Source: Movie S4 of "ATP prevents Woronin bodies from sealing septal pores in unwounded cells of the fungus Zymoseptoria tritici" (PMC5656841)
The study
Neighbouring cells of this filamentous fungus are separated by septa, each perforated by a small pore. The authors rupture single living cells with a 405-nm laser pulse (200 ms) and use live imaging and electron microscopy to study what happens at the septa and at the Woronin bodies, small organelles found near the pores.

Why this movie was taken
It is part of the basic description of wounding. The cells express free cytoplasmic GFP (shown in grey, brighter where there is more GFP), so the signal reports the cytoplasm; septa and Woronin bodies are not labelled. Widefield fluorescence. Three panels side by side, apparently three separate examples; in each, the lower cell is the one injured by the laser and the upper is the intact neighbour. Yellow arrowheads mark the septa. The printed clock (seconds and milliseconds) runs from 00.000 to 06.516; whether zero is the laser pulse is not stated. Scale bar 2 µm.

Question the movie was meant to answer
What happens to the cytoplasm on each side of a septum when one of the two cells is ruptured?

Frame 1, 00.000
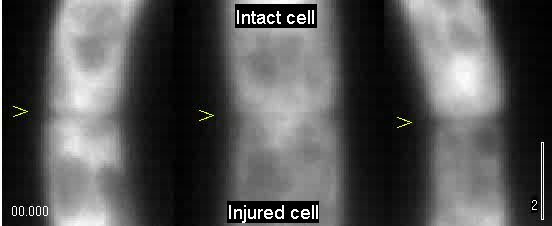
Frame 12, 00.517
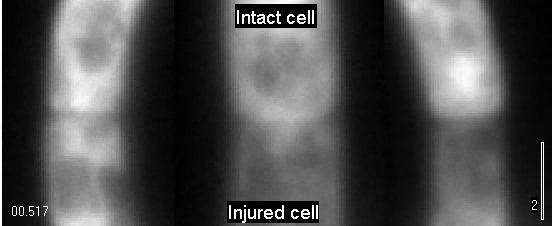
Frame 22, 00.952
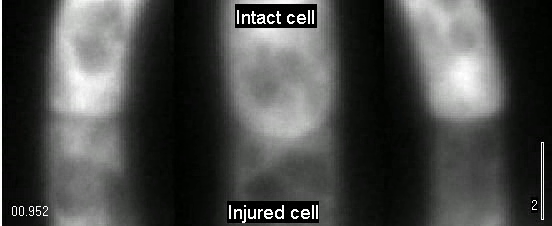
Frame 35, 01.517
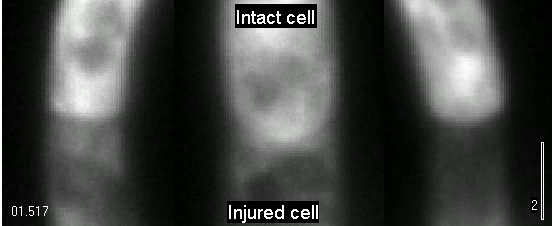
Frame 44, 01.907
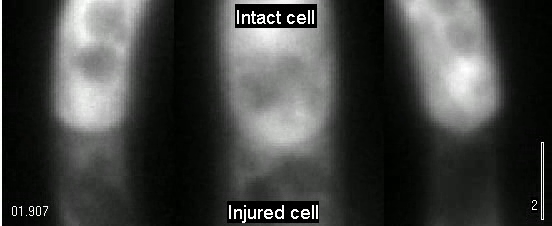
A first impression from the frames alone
GFP signal falls by half or more before the septum yields. Seen: in the left and right pairs the injured cell fades progressively while the septum stays almost flat. The boundary then becomes convex within about 0.25 s (about 1.65-1.9 s). Established: a cell bursting under turgor should lose pressure at or before bulk outflow. Inference: the early fading is either loss of fluorescence without rupture (bleaching by the wounding light) or slow solute leakage through a permeabilised membrane inside a wall that still holds pressure, with mechanical failure later. If so, total GFP loss is a poor clock for rupture, and septum curvature is the better one.

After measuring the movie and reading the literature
Early glow loss is probably laser bleaching
In two of three cells the green signal falls by more than half before the wall to the neighbouring cell clearly moves, and comparison with sister movies suggests, without proving it, that the wounding laser was still on and bleaching the cell, so the fade is not a clean record of leaking cytoplasm.

A turgid fungal cell that bursts should lose cytoplasm and pressure together. The first reader saw GFP vanish first and the septum yield later. That holds in 2 of 3 cells of S4: the left and right cells are at 46% and 34% of their starting signal at 1.65 s, when the boundary has moved about 6 px; it then jumps, from frame 39 in both, within about a quarter second. The middle cell does not fit: its contents flow and its boundary moves from about 0.4 s. The wording needs two limits. The early creep can be an edge-finding bias in the left cell but only partly in the right, and only the right boundary becomes clearly more convex.

Why the light fades is untested: there is no pulse mark, no pre-pulse frame and no second marker in S4. The favoured reading, about 65%, is that the laser was still on. In left and right, internal shadows shift by no more than about 2 px while over half the signal goes, although their pattern degrades after frame 21. The haze outside falls with the cell and does not rise at the jump. At frames 43-46 distal light drops in all three panels, more so far from the septum, though in left and right this follows directly on the jump and in the middle the net loss is small.

Sister movies show what laser light looks like. Cell and field glow, then go dark in a step, after about 0.6 s in S2, 1.3 s in S6 and 1 s in S7 #2: 3 of 7 GFP cells. In S6 the haze falls by more than half before the septum leaps. Against this, the Methods say 200 ms, S2's arrowheads mark three frames, and S3 and the first flash of S7 #3 are brief. The halving itself repeats in 0 of 7 other GFP cells; a weaker fall precedes collapse in 3 of 7.

A slow leak (12%) and a slow outflow with a resisting septum (18%) remain possible; the unexplained creep in the right cell favours the second, and S7 #3, which creeps and collapses only after a second flash, keeps delayed failure open. In S2 and S3 the response comes within about two frames of the flash.

The source paper reads the fade as bleeding and plots no time course in Figs 1-3 or the supplement. The nearest opened bleaching study, PMC4502462, used imaging light. Six searches found no report of this order. What remains is practical: in this movie GFP brightness is an unsafe clock for rupture. I score it as probably an artefact.

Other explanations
A. Slow leak through a permeabilised membrane while the wall holds pressure (first reader's second option): about 12%. For: large loss; S7 #3 creeps (brightest body y 85 to 93) for about 1.4 s at near-constant width and collapses only after a second flash, at frame 24 (1 of 7 cells). Against: haze falls rather than rises; no narrowing in right before the jump (74 to 78 px); a 27-kDa protein crossing an intact wall in 1.6 s is implausible (inference). Untested: no medium-side detector.
B. Real slow outflow with turgor falling and a septum that resists until a threshold: about 18%. For: about 4 of 6 px of creep in RIGHT exceed the simulated bias; shadow patterns degrade after frame 21; MIDDLE moves early with flow. Against: shadows are not displaced by more than about 2 px in left/right; in S2 (1 of 1) and S3 (3 of 3) the septum bends or the cell collapses within about two frames of the flash.
C. Imaging-light bleaching, focus drift or display rescaling alone: about 5%. Against: intact neighbours stay within about 7% over frames 1-47 in left/right; S2 loses only about 4% in 2 s before its pulse. Rescaling near frames 44-46 is likely and could change the size of the step.

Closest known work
Nearest opened: PMC5656841 (source): same cells and movie; treats GFP loss as bleeding and bending as a pressure drop; gives no relative timing.
PMC5745230 (review, opened in passages): leakage creates the pressure gradient that bends the septum; no bleaching or timing.
PMC4502462 (opened in passages): bleaching of cytoplasmic eGFP in Z. tritici, under imaging light, not a 405-nm wounding beam.
PMC2695808 (opened in passages): laser dissection of Schizophyllum hyphae; septum state from spilling cytoplasm; no GFP clock.
PMC5780497 (abstract only): fluorescence loss in photobleaching, the general principle.
What is left as new: only the measured order in two cells and the warning about using GFP as a clock in this movie; no new biology.

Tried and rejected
Half-maximum width of the left injured cell (fails once the neighbour dominates). Middle-panel edge before about 0.4 s (no contrast). Sagitta as a clean curvature clock (too noisy in left and middle). Simulated fixed septum as a full account of the creep: works for left, not for right. Repeated or spliced frames: frame differences give no sign of them. GFP haze spreading in the medium at the jump: not seen.

